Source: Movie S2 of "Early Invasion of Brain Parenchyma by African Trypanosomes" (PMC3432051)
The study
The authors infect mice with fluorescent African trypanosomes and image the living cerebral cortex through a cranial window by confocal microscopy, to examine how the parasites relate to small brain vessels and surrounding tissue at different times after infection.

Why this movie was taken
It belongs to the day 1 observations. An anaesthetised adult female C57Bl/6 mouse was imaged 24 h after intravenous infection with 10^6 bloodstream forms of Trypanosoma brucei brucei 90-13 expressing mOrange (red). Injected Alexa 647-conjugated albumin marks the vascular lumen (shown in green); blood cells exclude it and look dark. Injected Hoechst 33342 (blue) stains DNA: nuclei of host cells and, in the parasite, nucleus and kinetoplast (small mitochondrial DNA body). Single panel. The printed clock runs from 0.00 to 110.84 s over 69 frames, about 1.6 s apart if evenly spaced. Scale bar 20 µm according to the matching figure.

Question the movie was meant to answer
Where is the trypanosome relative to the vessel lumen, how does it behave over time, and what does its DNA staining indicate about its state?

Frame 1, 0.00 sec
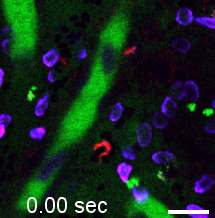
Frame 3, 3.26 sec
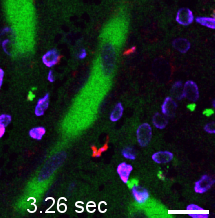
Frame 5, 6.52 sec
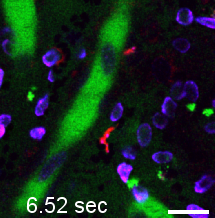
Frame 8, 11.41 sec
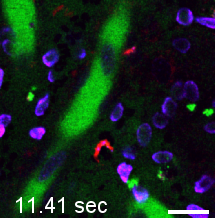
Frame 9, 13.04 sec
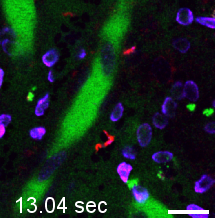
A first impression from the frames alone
An extravascular, motile trypanosome appears to carry two kinetoplasts and two nuclei 24 h after infection. Frames: the body stays outside the albumin-filled lumen throughout. Its best poses repeat one Hoechst order: two small spots in the posterior arm, then two larger ones. The order survives C, V, U and zigzag shapes, so chance overlap is unlikely. Established: bloodstream forms with two kinetoplasts behind two nuclei are post-mitotic and have not finished cytokinesis. Inference: a dividing parasite is already outside the blood on day 1. Either it left while in the cell cycle or it replicated after leaving; the movie cannot say which.

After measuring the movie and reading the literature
Dividing trypanosome outside a brain vessel, already published
One moving sleeping-sickness parasite just outside a blood vessel at the mouse brain surface carries two nuclei and two kinetoplasts (small DNA bodies) a day after infection, so it is partway through dividing, exactly as the paper's own figure reports.

African trypanosomes keep most of their DNA in a nucleus and a little in a kinetoplast near the flagellum base. A bloodstream-form cell that has copied and separated both, but not yet split, carries two small spots behind two large ones. The question was whether the bright parasite beside the vessel is in that state.

First, the limits. The movie is one optical plane of one cell for 111 s. There is no organelle marker, no z-stack and no follow-up to daughters. No other movie gave a clean one-nucleus control: a relative-contrast detector could not separate S1 from S2 reliably, S4 has no blue signal, and S3, S6 and S10 show too little.

Within those limits the observation holds. Four compact blue spots travel with the red body in 41 of 69 frames; the other 28 show two or three, mostly with both strong spots still visible. In 41 of 41 four-spot frames the two weak spots sit at one end and the two strong at the other. The pairing also holds in 41 of 41 when spots are grouped by brightness alone. The strong pair is about 3.5 times brighter, although in 6 of 41 frames the gap is small. Spacing does not change with time. The red body is one piece in 55 of 69 frames. It is at least 4.5 µm from the labelled lumen in all 69 frames, beating in place with a net shift under 3 µm.

The best reading is one parasite with two kinetoplasts and two nuclei. That the spots are these organelles is inferred from size, order and established layout. Completion of division, and whether replication began inside or outside the vessel, are untested.

The finding is not new. The source paper states it in its text, names this movie, and shows this cell in Figure 2 with blue-only panels. Figures 1 and 4 show other parasites without DNA state.

One caution remains. The paper says 'within the brain parenchyma'; the movie shows only 'outside the labelled lumen'. Dark discs, many about erythrocyte size, lie in a region of diffuse albumin and some shift around the parasite. A surface or bleed-affected space would fit too, though the authors excluded animals with extensive bleeding. A later thinned-skull study saw no dividing cell among over 4,025 extravascular meningeal trypanosomes and could not confirm early parenchymal entry except in one accidental case. That doubt is already in print.

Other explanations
1. Two overlapping or adhering 1K1N cells. For: two of each organelle; red mask in 2-3 pieces in 14 of 69 frames. Against: one piece in 55; both weak spots on one side of both strong ones in 41 of 41; stable spacing. About 3%.
2. Host DNA debris or mOrange bleed-through. Against: red fills the whole body, blue is compact spots that move with it. About 1%.
3. Arrested or light/dye-damaged 2K2N cell and not normal division. For: Hoechst with 405 nm light, no spacing trend in 111 s. Against: normal count and layout, vigorous beating. Two minutes is too short to tell; DNA state is unchanged by this rival. Under 10%, within the main reading.
4. Parasite in an unlabelled or stalled vessel. For: single optical plane; dark cell-like discs nearby. Against: no vessel wall or tube outline around it in green, and surrounding signal is tissue-like (18-30) not lumen-like (188). About 3-5%.
5. Surface, perivascular or bleed-affected space and not parenchyma. For: roughly oval dark discs of about erythrocyte size, some rearranging round the parasite, and diffuse albumin about 30 against 3 in neighbouring dark tissue; S1/Figure 1 shows no obvious discs by eye; PMC4400075 could not confirm parenchymal entry except in one case of skull penetration. Against: authors excluded animals with extensive bleeding; discs also vary widely in detected size (about 5-23 µm²), so not all are erythrocytes. Open, about 40%.

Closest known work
PMC3432051 (source; passages and Figures 1, 2, 4 opened): identical observation, cell and interpretation. Nothing in the main finding is left as new.
PMC4400075 (passages opened): over 4,025 extravascular meningeal trypanosomes in more than 62 mice, no sign of division and none with more than two DNA concentrations; could not confirm early parenchymal invasion except after accidental skull penetration. Same: live cortex-surface imaging with a DNA-binding label. Differs: thinned skull, furamidine, dura; opposite result on division.
PMC4906371 (passages opened; replication statement read in its abstract): adipose forms can replicate. Another tissue.
PMC9732351 (abstract opening only): adipose forms divide about every 12 h.
PMC8445408 (opened by keyword; only a reference-list hit): not informative.

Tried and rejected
Spacing over time as a sign of ongoing separation: none, rho 0.04 and 0.01.
Relative-contrast spot detector as a one-nucleus control: failed. Counts shift with threshold in S1 (mode 3 to 1) and S2 (mode 4 to 2), and at the loosest threshold S1 also gives 4 spots in 11 of 50 frames, so it does not separate S1 from S2 cleanly.
Other movies as controls: S4 blue is empty; S3 shows only faint smears at the parasite; S6 and S10 too weak.
Second faint parasite in S2: DNA signal too weak to count.
The still red body right of the vessel was not typed; its intensity measure varied about 2% over time.

